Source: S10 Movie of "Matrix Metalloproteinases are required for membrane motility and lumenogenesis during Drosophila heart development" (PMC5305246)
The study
The authors alter the levels of the two Drosophila Mmps, Mmp1 and Mmp2, which are enzymes that cut extracellular matrix, and film embryonic heart formation. Heart cells (cardioblasts) lie in two bilateral rows that migrate collectively towards the dorsal midline of the embryo.

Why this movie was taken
It is the Mmp2 overexpression case. A live embryo carries UAS-Mmp2 driven by mef2-GAL4, which is active in heart and body wall muscle cells. Other movies in the set show wildtype, mutant and knockdown embryos. Going by the text and companion movies, green is tup-GFP, marking cardioblast nuclei, and red is Moesin-mCherry, an actin-binding marker also driven by mef2-GAL4; nuclei with both signals look yellow. Single panel, dorsal view, posterior to the right. Each frame is a projection of a 20–30 µm confocal stack (1 µm steps), one per minute for 30 min. Scale bar 25 µm.

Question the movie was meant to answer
With extra Mmp2 in the cardioblasts, how are the two rows arranged, how do they move, and what does their leading edge do?

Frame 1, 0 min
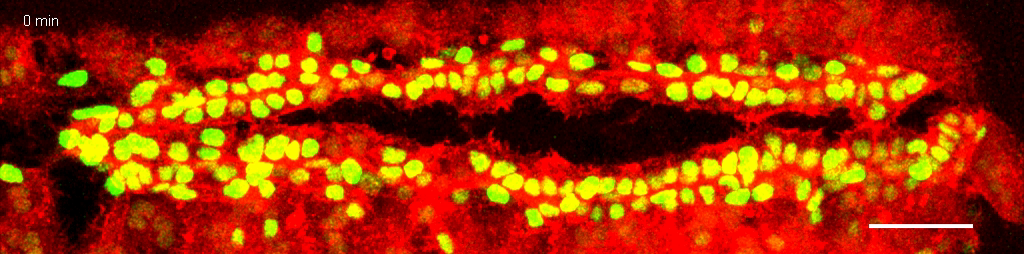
Two rows of cardioblasts are partway through closing the embryonic heart. In normal embryos, each row migrates dorsally as a coherent epithelial strip beneath the closing epidermis. The cells extend actin-rich protrusions from their leading edge, meet their contralateral partners and enclose a lumen. They move over and within extracellular matrix that guides and anchors them, so Mmp2, which cuts matrix, could free the cells to advance or remove the cues and attachments that keep them in file. Here the cardioblasts and body wall muscles make extra Mmp2, testing that balance.

At the start, the rows lie close together toward both ends of the heart but remain apart in the middle, across a lens-shaped gap up to about 14 µm wide. The gap probably holds amnioserosa and other cells that do not drive mef2-GAL4, so it is unlabelled rather than empty. Moesin-mCherry shows a ragged leading edge with short protrusions reaching into it.

Not all the uneven look is disorder. The wildtype companion embryo also has an outer file of tup-GFP nuclei (probably pericardial), a cluster several nuclei deep at the anterior end, and pairs of dim nuclei recurring along its single file. The dim pairs could be ostial cardioblasts, two beside every four generic ones in each abdominal hemisegment (PMC6033539). In this embryo a seemingly empty stretch of one row likewise holds two dim nuclei. Unlike wildtype, the brighter cells between dim pairs are bunched two or more deep here. One frame cannot show whether Mmp2 caused this.

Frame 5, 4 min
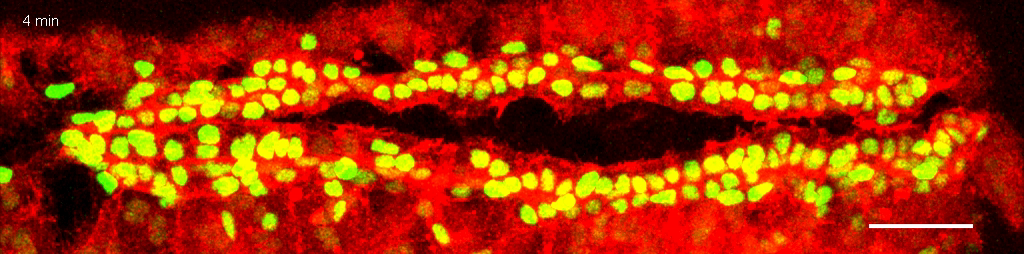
The two cardioblast rows are still closing, but barely in the middle: the widest part of the gap narrows by less than 1 µm, to about 13 µm. Closure shows at the ends. The thin anterior tip of the gap seals over several micrometres, and toward the posterior the slit between the rows thins and is crossed by Moesin-mCherry strands, as expected if closure advances from the ends. Spikes and small lobes along both leading edges change shape from minute to minute, so extra Mmp2 has not abolished actin protrusion. Over so short a time, little of that activity becomes net advance of the middle of the rows.

Cardioblasts also shift relative to their neighbours. In one stretch, a staggered group of nuclei settles into a smoother single-file arc, probably because the cells remain adherent. Normal cardioblasts step forward and back every minute or two, by a micrometre or two (PMC13227416), so at one frame per minute this may be one phase of that stepping rather than lasting repair. In the opposite row, the stretch with only two dim nuclei and the clump beside it persist. Two outer nuclei now overlap in projection, which is not evidence of fusion.

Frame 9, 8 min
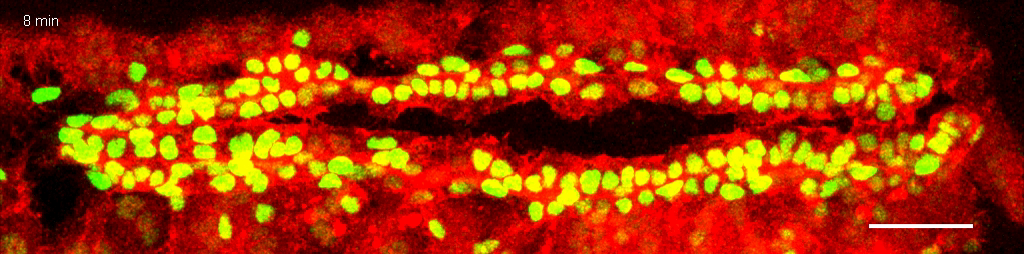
The two cardioblast rows are now closing unequally. Across the widest part of the gap, one row advances about 1 to 1.5 µm, its leading edge and nuclei moving together, while the opposite row moves about half a micrometre or less. Slight drift or roll of the embryo added to equal convergence could give the same result, and in the wildtype companion one row also advances about twice as far as the other, so the inequality alone does not point to Mmp2. The gap is still about 12 µm wide.

Both leading edges remain active. Moesin-mCherry lobes and fine spikes keep remodelling, and anteriorly they now break the slit into small pockets, perhaps through early contacts between rows. Posteriorly the slit narrows and reopens within minutes, so the thinning noted earlier was not steady closure.

Row order does not improve. In the advancing row, the pair of dim nuclei keeps its wide spacing from the bunched group beside it. In the lagging row, two widely spaced nuclei bordering the gap stay about 10 to 11 µm apart (close-up). Neighbours do not crowd into these spaces. Weakened matrix anchorage from excess Mmp2 could explain this, but the movie alone cannot show it.

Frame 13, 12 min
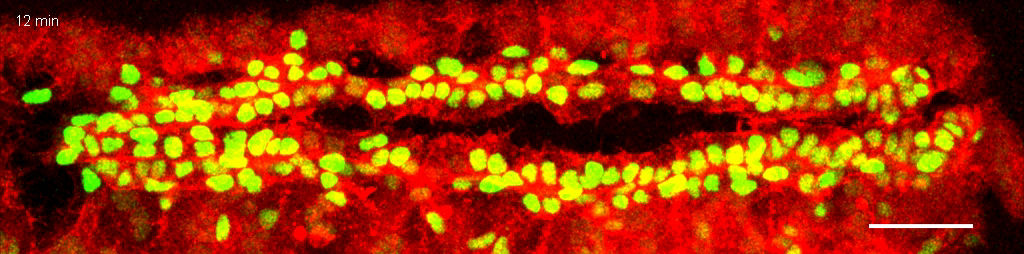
The two cardioblast rows now converge from both sides at the anterior end of the gap, where nuclei of each row move about 1 µm towards the midline. Along the middle and posterior of the gap, the row that led earlier still does most of the moving, about 1 µm against almost nothing opposite. The gap narrows by only about 1 µm, to roughly 11 µm, while its nuclei move slightly more than its edge, suggesting that nuclei partly catch up with leading edges already extended.

Protrusion remains vigorous. By 12 min, Moesin-mCherry-rich strands cross the posterior corner of the gap, perhaps as first contacts between rows. Anteriorly, cell edges bridge the slit and part the pockets there from the main gap, but those pockets persist, so contact has not yet become steady zippering.

Within the group bunched beside the dim pair, cells keep rearranging (close-up). Two overlapping nuclei come to lie side by side, uncovering a third, dimmer nucleus that had lain partly beneath them. These cells are probably still attached to one another, and they shuffle without spreading into single file. Excess Mmp2 may have weakened longer-range matrix guidance, but that remains inference.

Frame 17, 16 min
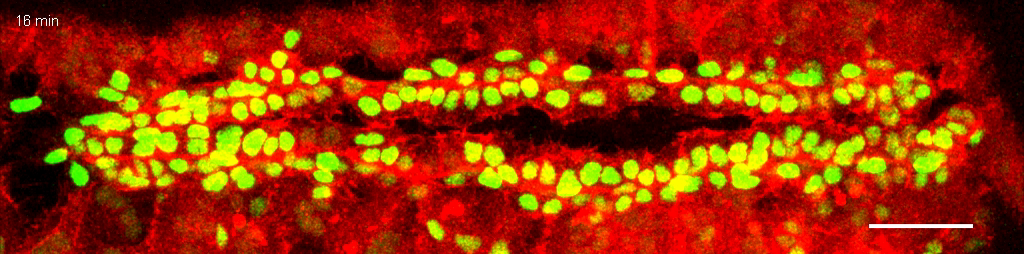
The two cardioblast rows now close along their whole unsealed length. Facing nuclei converge by a little over 1 µm in 4 min, both beside the anterior pocket and along the middle of the gap, and the widest part narrows slightly, to roughly 10 to 11 µm.

What sets the anterior side apart is contact rather than speed. The rows are already close there, so the same advance shrinks the anterior pocket from about 13 to 7 µm long (close-up), as Moesin-mCherry-rich cell edges spread into it from its anterior side. Because this continues from minute to minute, it looks more like progressive closure than the earlier flickering, though projection cannot prove that the rows have adhered. Spikes still line the open middle.

In the bunched group, the upper nuclei slide anteriorly over the dimmer one beneath them, so three nuclei now form a short column across the row. The cells are probably still attached, but this stacks them rather than spreading them towards the dim pair alongside. With extra Mmp2, the rows can therefore advance without regaining single-file order.

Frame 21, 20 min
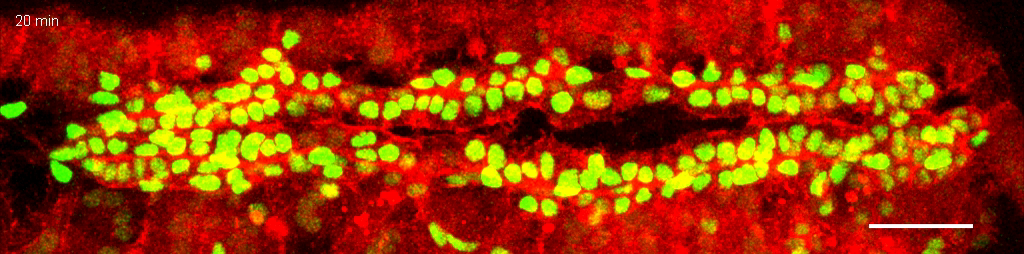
The two cardioblast rows now converge unevenly again, and the strongest movement is anterior to the open gap. There, one row sweeps about 1.5 to 2 µm towards the midline. Its outer nuclei move with the inner file, so the cells probably remain mechanically coupled and are carried as a sheet (close-up). The facing row, with its stacked group and dim pair, hardly moves.

The advancing row closes the slit with actin. A Moesin-mCherry-rich lobe crosses the pocket at 17 min, and by 20 min only a small pocket and a thin slit remain between the rows. Further back, cell edges pinch the anterior corner of the main gap into a nearly separate pocket; this neck is too recent to call stable adhesion. Nuclei along the middle advance less than 0.5 µm per row, and the gap is still roughly 10 µm wide.

The same advancing row is loosening further back. Beside the open gap, its two widely spaced nuclei draw apart along the row, from about 12 to 14 µm, and no nucleus enters the space. Cells with extra Mmp2 can thus still protrude and move collectively, but opposite rows do not advance in step. Uneven matrix attachment could explain this, though it is not seen here.

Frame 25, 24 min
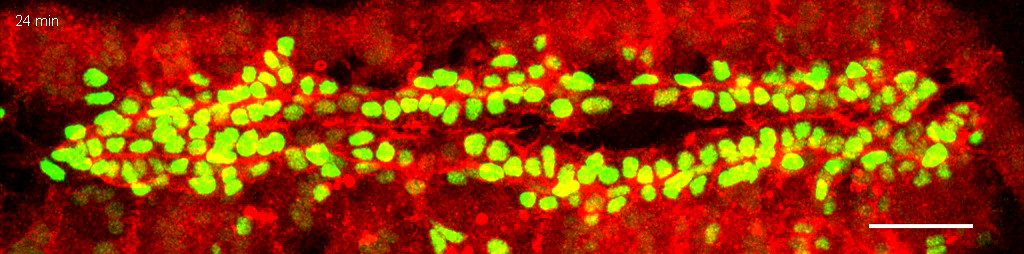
The two cardioblast rows now converge from both sides at the anterior end of the gap. In the row that lagged earlier, the cells just posterior to the dim pair shift together by about 1 to 1.5 µm towards the midline, while facing nuclei come in by a little under 1 µm (close-up). This opposed movement rules out simple drift and suggests local coupling. The stacked group on the anterior side of the dim pair moves less than 0.5 µm, so the catching up is local.

Cell edges stay active between the rows. The bridge separating the anterior pocket from the main gap persists, which strengthens the case for contact, and from 23 min Moesin-mCherry-rich strands divide the shrinking pocket. The main gap remains about 8 µm wide.

One elongated nucleus rounds up and slips sideways, yet the stack is not resolved. Beside the gap, the two separating nuclei of the facing row are now about 17 µm apart, so that row is opening lengthwise even as it advances. Extra Mmp2 therefore coexists with active protrusion and slow closure; the persistent disorder could reflect poor matrix guidance, which is not visible here.

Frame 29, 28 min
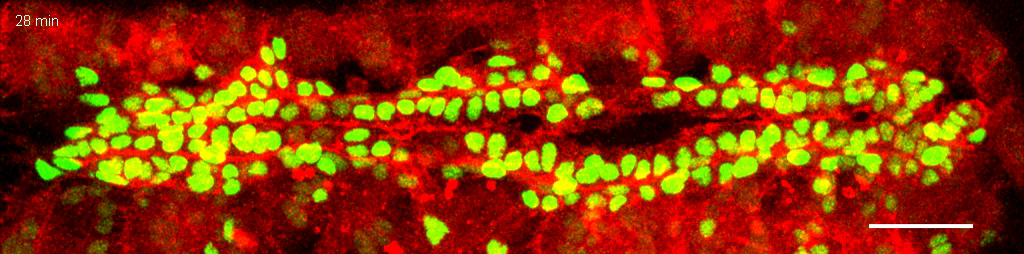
The row carrying the stacked group now does most of the closing at the anterior end, and its inner and outer cells move together. Nuclei beside the gap's anterior corner shift about 1 to 1.5 µm towards the midline, mostly by 26 min, the stacked group nearly 1 µm, and outer nuclei behind them about as far (close-up). The cells therefore appear coupled across the row, although some outer nuclei may not be cardioblasts. The facing file hardly moves, and its nuclei anterior to the gap space out a little more evenly, so order can still improve locally with extra Mmp2.

The strands dividing the anterior pocket are gone by 26 min, so they were exploratory protrusions rather than lasting contacts. The bridge behind the pocket persists. The main gap narrows by about 1 µm, to roughly 7 µm. Nuclei along its middle converge by about the same amount, so the rows close it by moving as a whole rather than by stretching their edges alone.

Row integrity does not recover. The two separating nuclei of the facing row reach about 19 µm apart beside the gap, with no nucleus between them, and the dim pair in the stacked group's row stays widely spaced.

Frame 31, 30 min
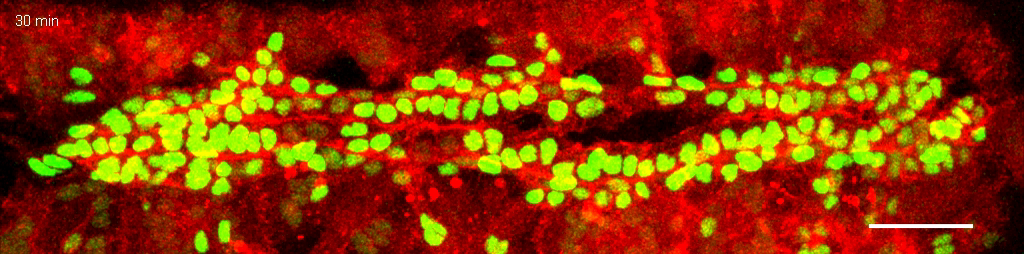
The row containing the stacked group now does most of the advancing. Anterior to the gap its nuclei shift about 0.5 to 1 µm towards the midline while the facing file holds still. Along the main gap the same row and its leading edge also come in by roughly 0.5 to 1 µm, with almost no nuclear movement opposite (close-up). Slight drift added to equal convergence could give part of this imbalance.

Cell edges thin the anterior pocket and fill the gap's posterior corner, but the middle stays about 7 µm wide. The two separating nuclei of the facing row are now nearly 20 µm apart, against about 11 µm at the start. They border the last open part, so a thinned or broken row may be one reason it closes late. The stack and the widely spaced dim pair also remain.

Over 30 min, cardioblasts with extra Mmp2 have roughly halved the gap without sealing it. They keep protruding and moving together, but advance unequally and stay unevenly ordered. Nuclei and leading edges advanced by similar amounts, so this is migration of the rows rather than reaching alone. Impaired matrix guidance or anchorage remains a plausible cause; showing it needs matrix labelling and repeated embryos.

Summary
Cardioblasts close the embryonic heart by migrating as two attached rows, with actin protrusions leading and matrix providing guidance and anchorage. Here they also make extra Mmp2, which could loosen both.

At 0 min the rows are unevenly ordered around a gap up to 14 µm wide. To 8 min closure is slow, although Moesin-mCherry spikes and lobes remodel constantly. From 12 min both sides contribute anteriorly, and by 16 min edges spread into the anterior pocket. A bridge forms behind that pocket around 20 min and persists, probably as contact between rows, while strands seen at 23–24 min are withdrawn by 26 min.

By 30 min the gap is about 7 µm wide and much shorter, but unsealed. Nuclei and leading edges advance by similar amounts, so the rows close the gap by migrating, not by edge extension alone. Meanwhile one row opens lengthwise beside the gap: two neighbouring nuclei go from about 11 to 20 µm apart, mostly after 16 min. The cells can therefore protrude and move together without keeping even rows.

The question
The movie answers this partly. The rows are cohesive but irregular: nuclei are stacked (0, 16 and 30 min) and one stretch parts (16–30 min). The outer file, the deep anterior cluster and the recurring dim pairs also occur in the wildtype companion, so they are not defects. The rows converge slowly. Along the middle, one row moves about 5 µm and the other about 3 µm in 30 min, together roughly 0.26 µm/min, against about 0.6 µm/min in the wildtype embryo. Wildtype narrows from 14 to 7 µm in about 12 min. Its rows also advance unequally, so inequality alone is not a sign of Mmp2. The leading edge stays active, with spikes and lobes throughout and strands crossing the narrow gap, but only some contacts last (20–30 min).

It cannot show that Mmp2 causes these features. This is one embryo per genotype, not matched for stage, without matrix labelling.

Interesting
1. Closure is strongly anterior-biased. The gap's anterior end retreats by about 70 µm, its posterior end by about 10 µm (0 versus 30 min). In the wildtype companion both ends retreat by 50 µm or more, so the bias is not a general rule, though the posterior here starts further closed. I am confident of the bias, not its cause. Compare staged embryos and cut amnioserosa by laser.

2. The stretch beside the stacked group widens from roughly 14 to 22 µm, as the stack shifts anteriorly and the cells posterior to the stretch stay in place. It is not empty: two dim nuclei sit in it throughout, possibly an ostial pair (two ostial and four generic cardioblasts per hemisegment, PMC6033539). Wildtype rows also lengthen, their anterior nuclei moving forward and posterior ones back, so axial tension is probably normal, and a weakly anchored row may yield locally. Confidence is good for the widening, moderate for the identity. Label Svp or Doc, and measure recoil after cutting.

3. The last open part lies beside the pair of nuclei that separate. Their outer neighbours part too, and no nucleus is seen between them, so the row may be thinning or tearing there. The wildtype file stays continuous. Confidence is good for the separation, low for its delaying closure; depth could hide a nucleus. Use a membrane marker and test whether such sites close last across embryos.

